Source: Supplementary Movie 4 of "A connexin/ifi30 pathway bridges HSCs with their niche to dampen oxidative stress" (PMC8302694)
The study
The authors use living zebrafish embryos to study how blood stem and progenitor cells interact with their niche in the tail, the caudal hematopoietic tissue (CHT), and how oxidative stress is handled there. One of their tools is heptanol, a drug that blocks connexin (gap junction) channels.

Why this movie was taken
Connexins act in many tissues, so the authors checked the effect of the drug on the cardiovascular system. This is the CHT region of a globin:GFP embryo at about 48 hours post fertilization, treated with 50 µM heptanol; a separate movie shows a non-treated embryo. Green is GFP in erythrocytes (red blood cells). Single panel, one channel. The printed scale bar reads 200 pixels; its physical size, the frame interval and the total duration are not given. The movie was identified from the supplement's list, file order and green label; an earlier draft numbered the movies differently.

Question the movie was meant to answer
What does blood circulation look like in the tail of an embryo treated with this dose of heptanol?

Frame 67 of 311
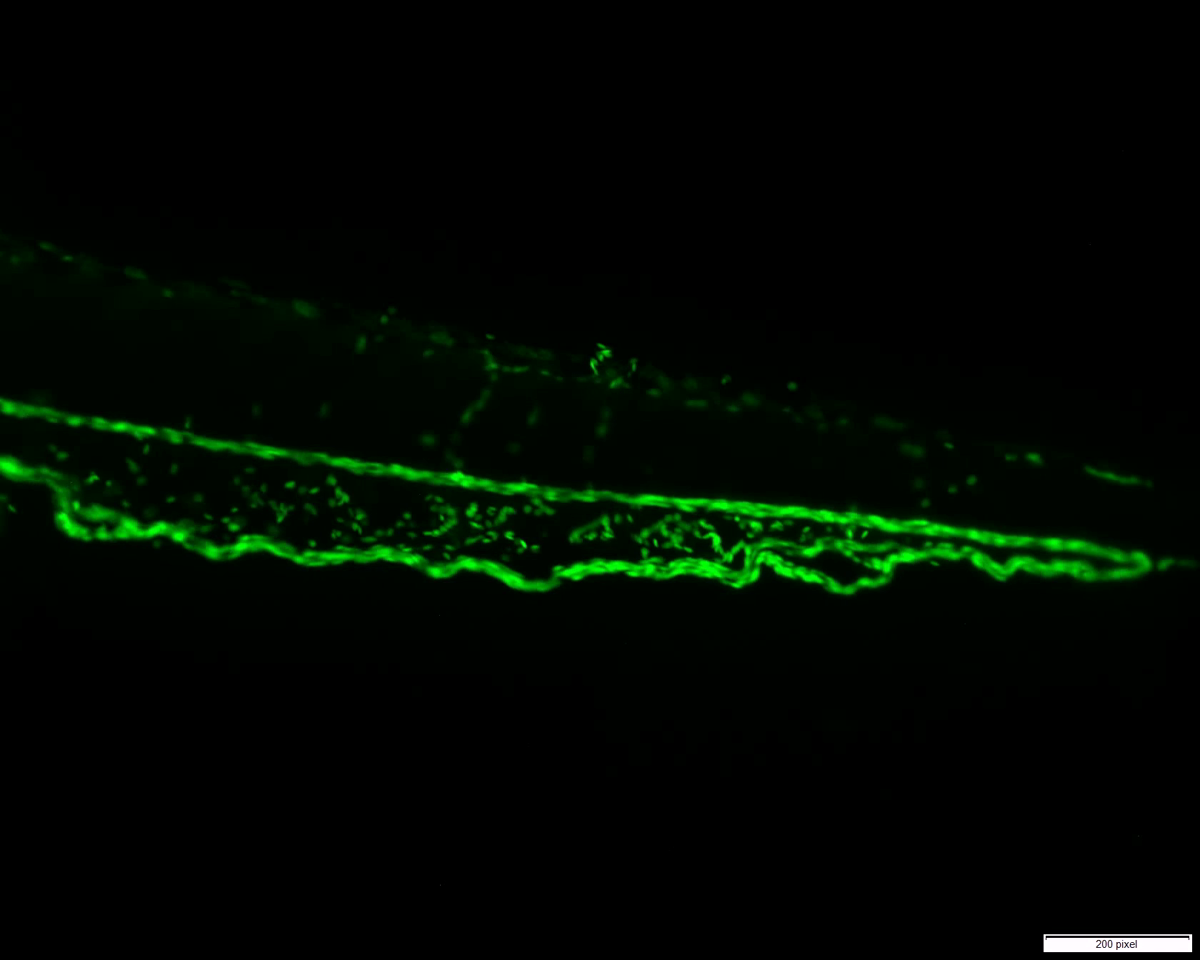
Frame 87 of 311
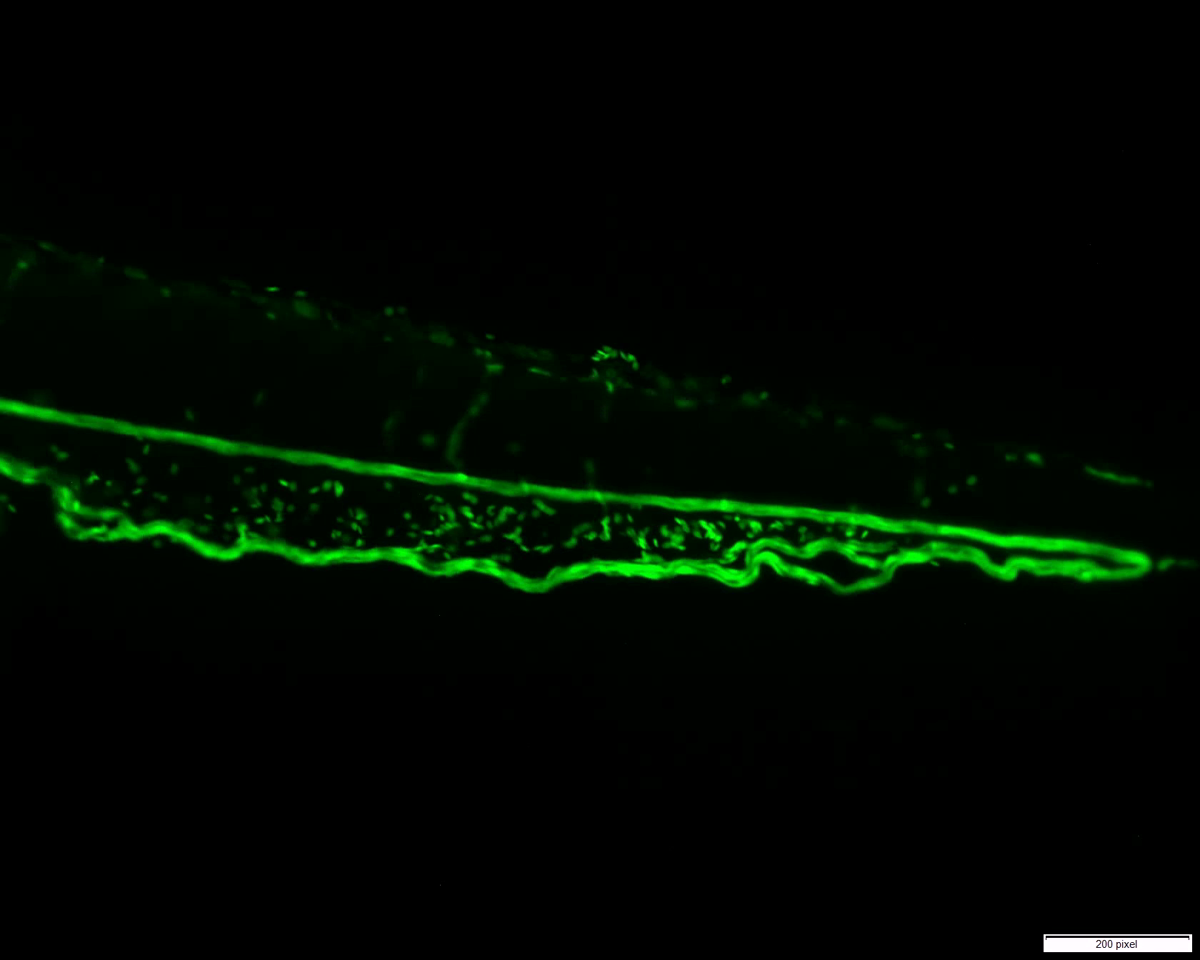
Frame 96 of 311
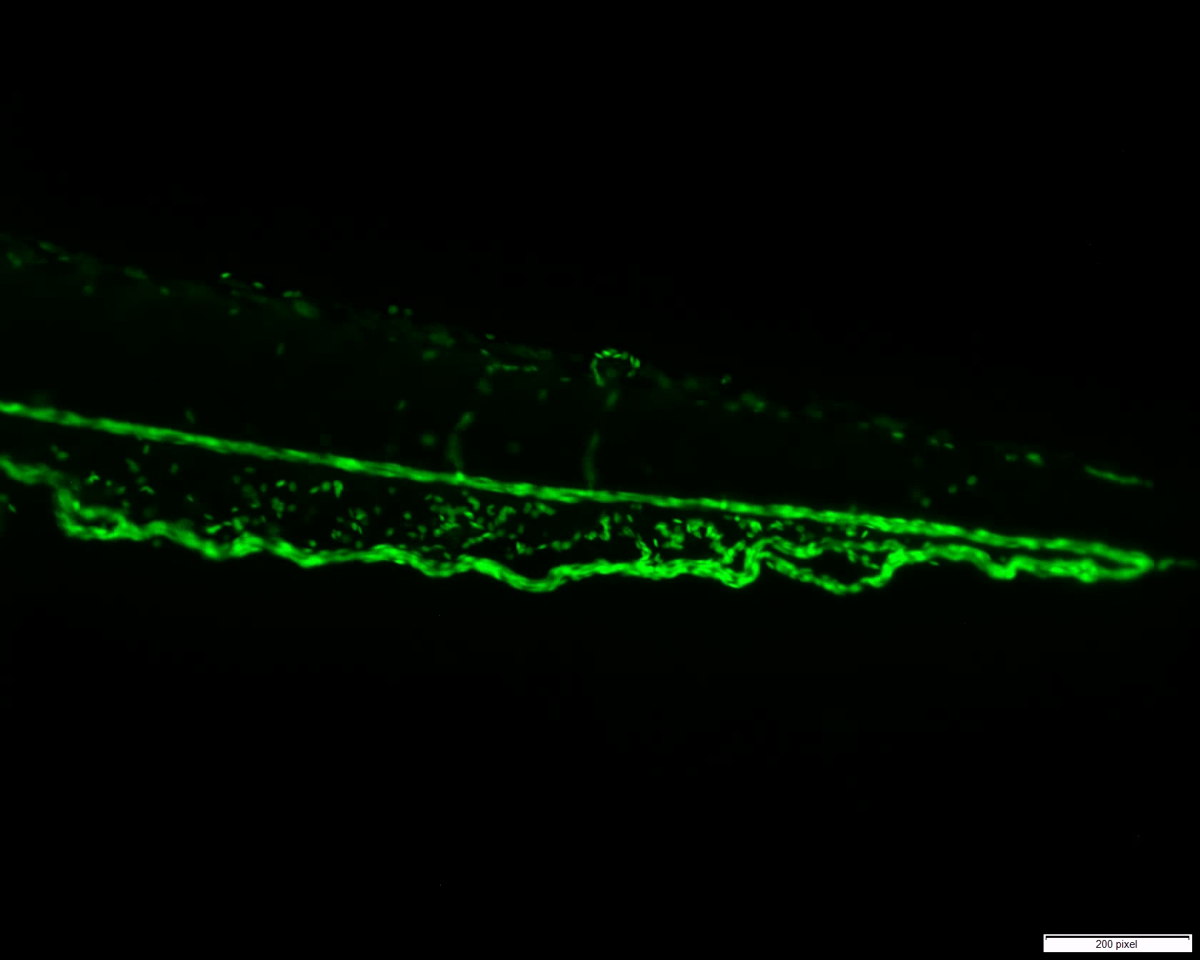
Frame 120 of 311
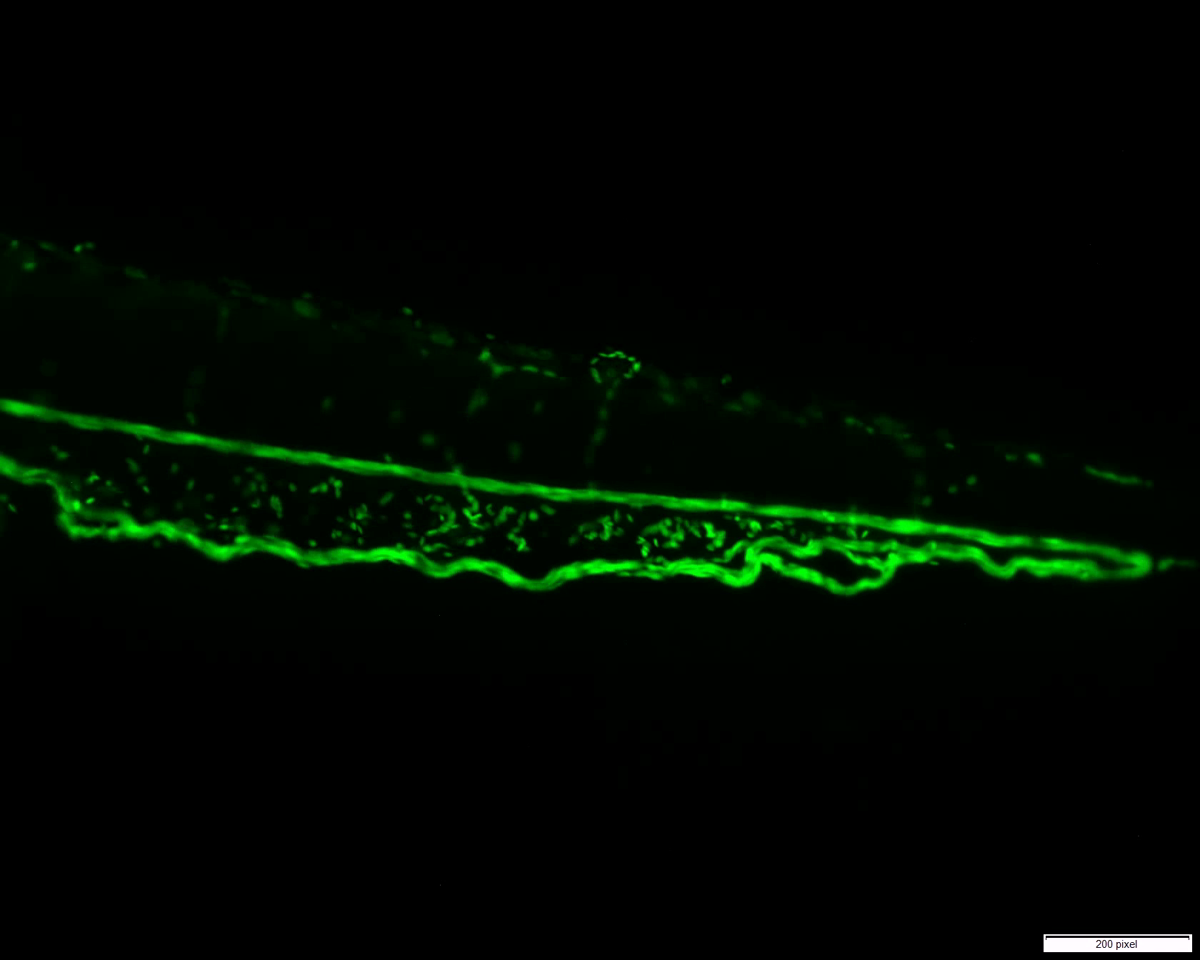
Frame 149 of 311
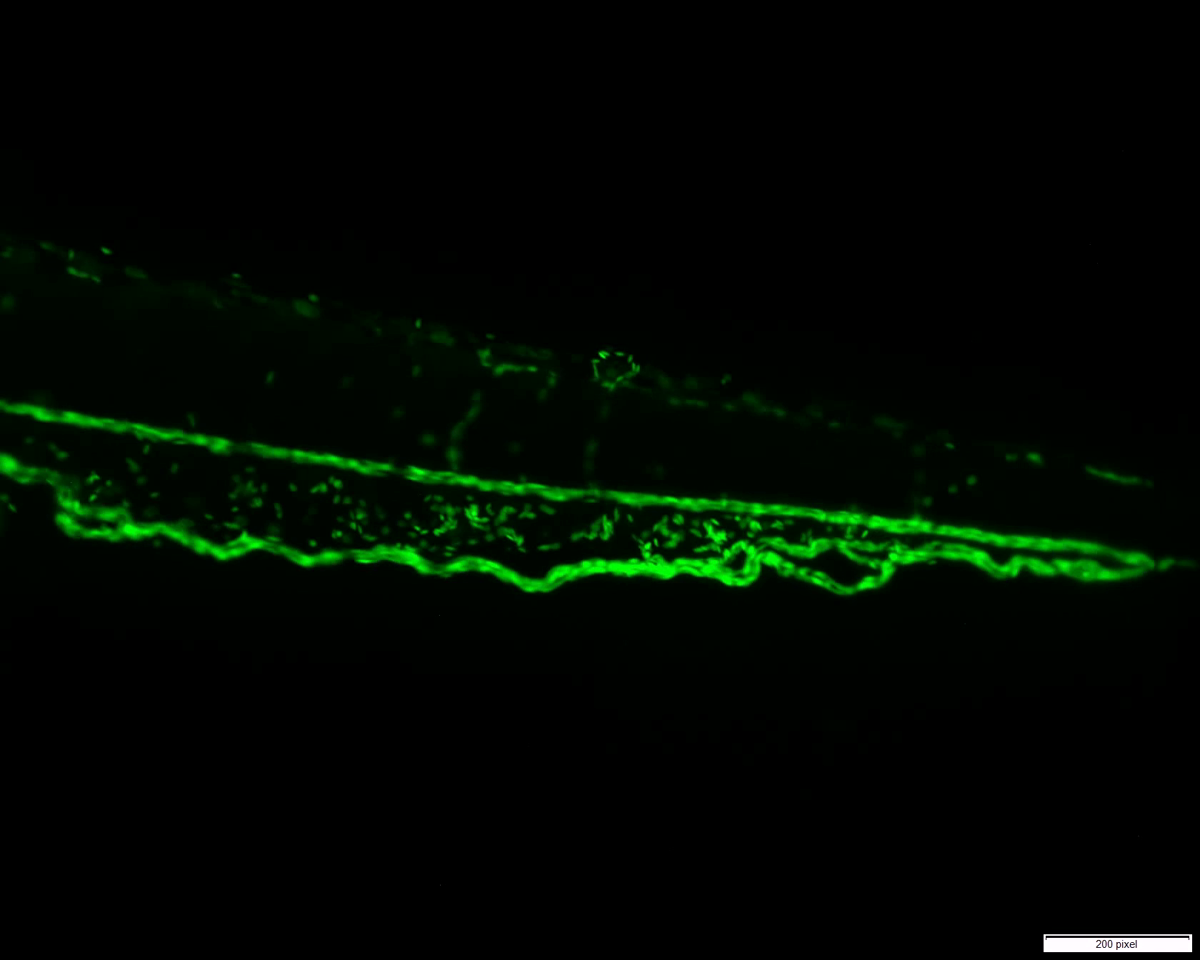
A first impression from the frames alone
One segmental drain sets the traffic of one particular niche channel. Seen: batches of erythrocytes cross aorta level beneath the ring, stand as a column under the aorta and run as a train along one plexus channel (61-77, 120-135, 285-301). Sparse spells in the branch (about 101-105, soon after 200) are followed by sparse stretches in the channel (about 111-120, about 239). Neighbouring plexus cells keep their places meanwhile. Established: the caudal venous plexus receives intersegmental venous blood and hosts stem cells. Inference: the niche may be divided into territories fed by individual drains, so a circulating stem cell's lodging site could depend on which drain it took.

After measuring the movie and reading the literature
One segmental vein feeds one niche channel
In one zebrafish embryo's tail, red blood cells coming down one small body-segment vein run into one stretch of one channel in the blood stem cell niche, and an untreated embryo has similar routes; this looks like ordinary plumbing, and whether it affects where stem cells settle was not tested.

What these movies cannot test comes first. No single drain was blocked, no cells were photoconverted, vessels were not labelled, and no movie shows stem cells together with segmental flow. The idea that drains divide the niche into stem-cell territories is therefore untested.

What is seen is a route. Red cells come down the segmental vessel beneath the dorsal ring, pass the aorta and run trunkward along one plexus channel. The moving-pixel map and kymograph show it, and trains appear in all three windows named. Density changes in the drain reappear beneath the aorta after about 6 frames (r 0.81) and in the channel after about 16 (r 0.57). Of six segmental vessels, only this one predicts the channel.

The match is incomplete. Four of six sparse spells in the channel follow one in the drain, and four of eight dense spells do. The reader's first sparse pair holds and the second does not. Past x~520 the drain's signal is lost: another slow vessel joins there and a stub leads to the vein. A trickle also arrives from the tail-side plexus. So the drain probably feeds one stretch, about a segment long, and the claim that it sets the whole channel is not supported. Main supplier is an inference, since flux was not counted.

In the untreated embryo, two of six mapped vessels show similar routes, so heptanol is not needed. In total 3 of 12 vessels in two embryos show one. Some of the rest carry flow upward or overlap, and directions of four were not measured. This is no basis for a general rule.

The 1 mM movie, probably the same animal as this one (not stated in the legends), shows drain and upstream channel both still while the aorta moves. All segmental flow is stopped there, so it agrees with dependence without isolating it. A few cells still move in the downstream half, at least one from the stub end.

The source paper uses these movies only to judge circulation; Fig. 6 shows no flow. The nearest paper opened, PMC10706262, already describes retained plexus connections that act as niche and drain segmental blood. Red-cell flow at 2 dpf has been tracked and modelled. What is left is a small, time-resolved example of known anatomy.

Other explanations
1. Shared heartbeat or brightness change. Against: zero-lag r 0.00 (foot) and 0.13 (channel), lag grows along the path, 5 of 5 other vessels lack the match. 2%.
2. Overlap in projection, channel fed mainly from elsewhere. For: the aorta hides the crossing, there is a tail-side trickle, and 4 of 8 channel-dense spells are unmatched. Against: foot r 0.81 just beyond the crossing, and tracks running on into the channel. 8%.
3. Frame holds or encoding make the batches. Against: holds recur every 10 frames and were removed. 1%.
4. A heptanol effect. Against: 2 similar routes in the untreated embryo. One embryo per condition, so a change in degree is not excluded. 4%.
5. Drain territories steer stem cells. Compatible with the plumbing; untested. About 5%, in addition to the plumbing reading.

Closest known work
PMC10706262 (opened, passages), the nearest: retained central plexus branches serve as a haematopoietic niche, some connections drain intersegmental blood to the caudal vein between 3 and 5 dpf, and venous flow is almost exclusively in the most ventral branch. Same: the drainage anatomy and the poorly perfused central plexus. Left as new: only the time-resolved link from one drain to one channel stretch, at 48 hpf, in 3 vessels of 2 embryos.
PMC9251365 (opened, passages): red-cell tracking from 2 dpf, downward vessels classed as venous; no drain-by-drain routes in the passages read.
PMC10721208 (opened, passages): red-cell network model of segmental vessels and plexus at 2 dpf; no stem-cell territories in the passages read.
PMC5054008 (opened, passages): red-cell simulation in the plexus.
Seen in search results only: PMC8318303, PMC6026200, PMC6737902, PMC3463525, PMC8222393. Stem-cell homing to plexus hotspots is recalled from memory; the search did not return it.

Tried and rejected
WENT AGAINST THE READING: correlation lost past x~520; 2 of 6 channel-sparse, 3 of 7 drain-sparse and 4 of 8 channel-dense spells unmatched; second sparse pair failed; 9 of 12 vessels mapped show no route; x~520 drain to channel r 0.40 at lag -25 (p 0.16), though cells visibly enter from it; moving cells in the downstream half with the drain silent.
Chance-level hits: x~455 to tail-side plexus r 0.66 at lag -40 (p 0.01), x~520 to the foot lag -51 (p 0.05); in Movie 3, x~335 to one channel position p 0.003 and x~125 to the x~48 foot p 0.013. No multiple-test correction was made, so single p values are weak alone; the ordered lags carry more weight.
CORRECTED: my first report matched the drain gap at 224-227 to the channel gap at 217-225. It comes too late and is unmatched.
TRIED: removal of held frames; circular-shift null; checks failed on memory and were rerun (21, 22). Automated speeds in a check are unreliable where tracks are sparse or overlap. No flux budget: the drain is out of focus. Movie 3 drifts about 14 px; it was corrected before a check, not in a check.

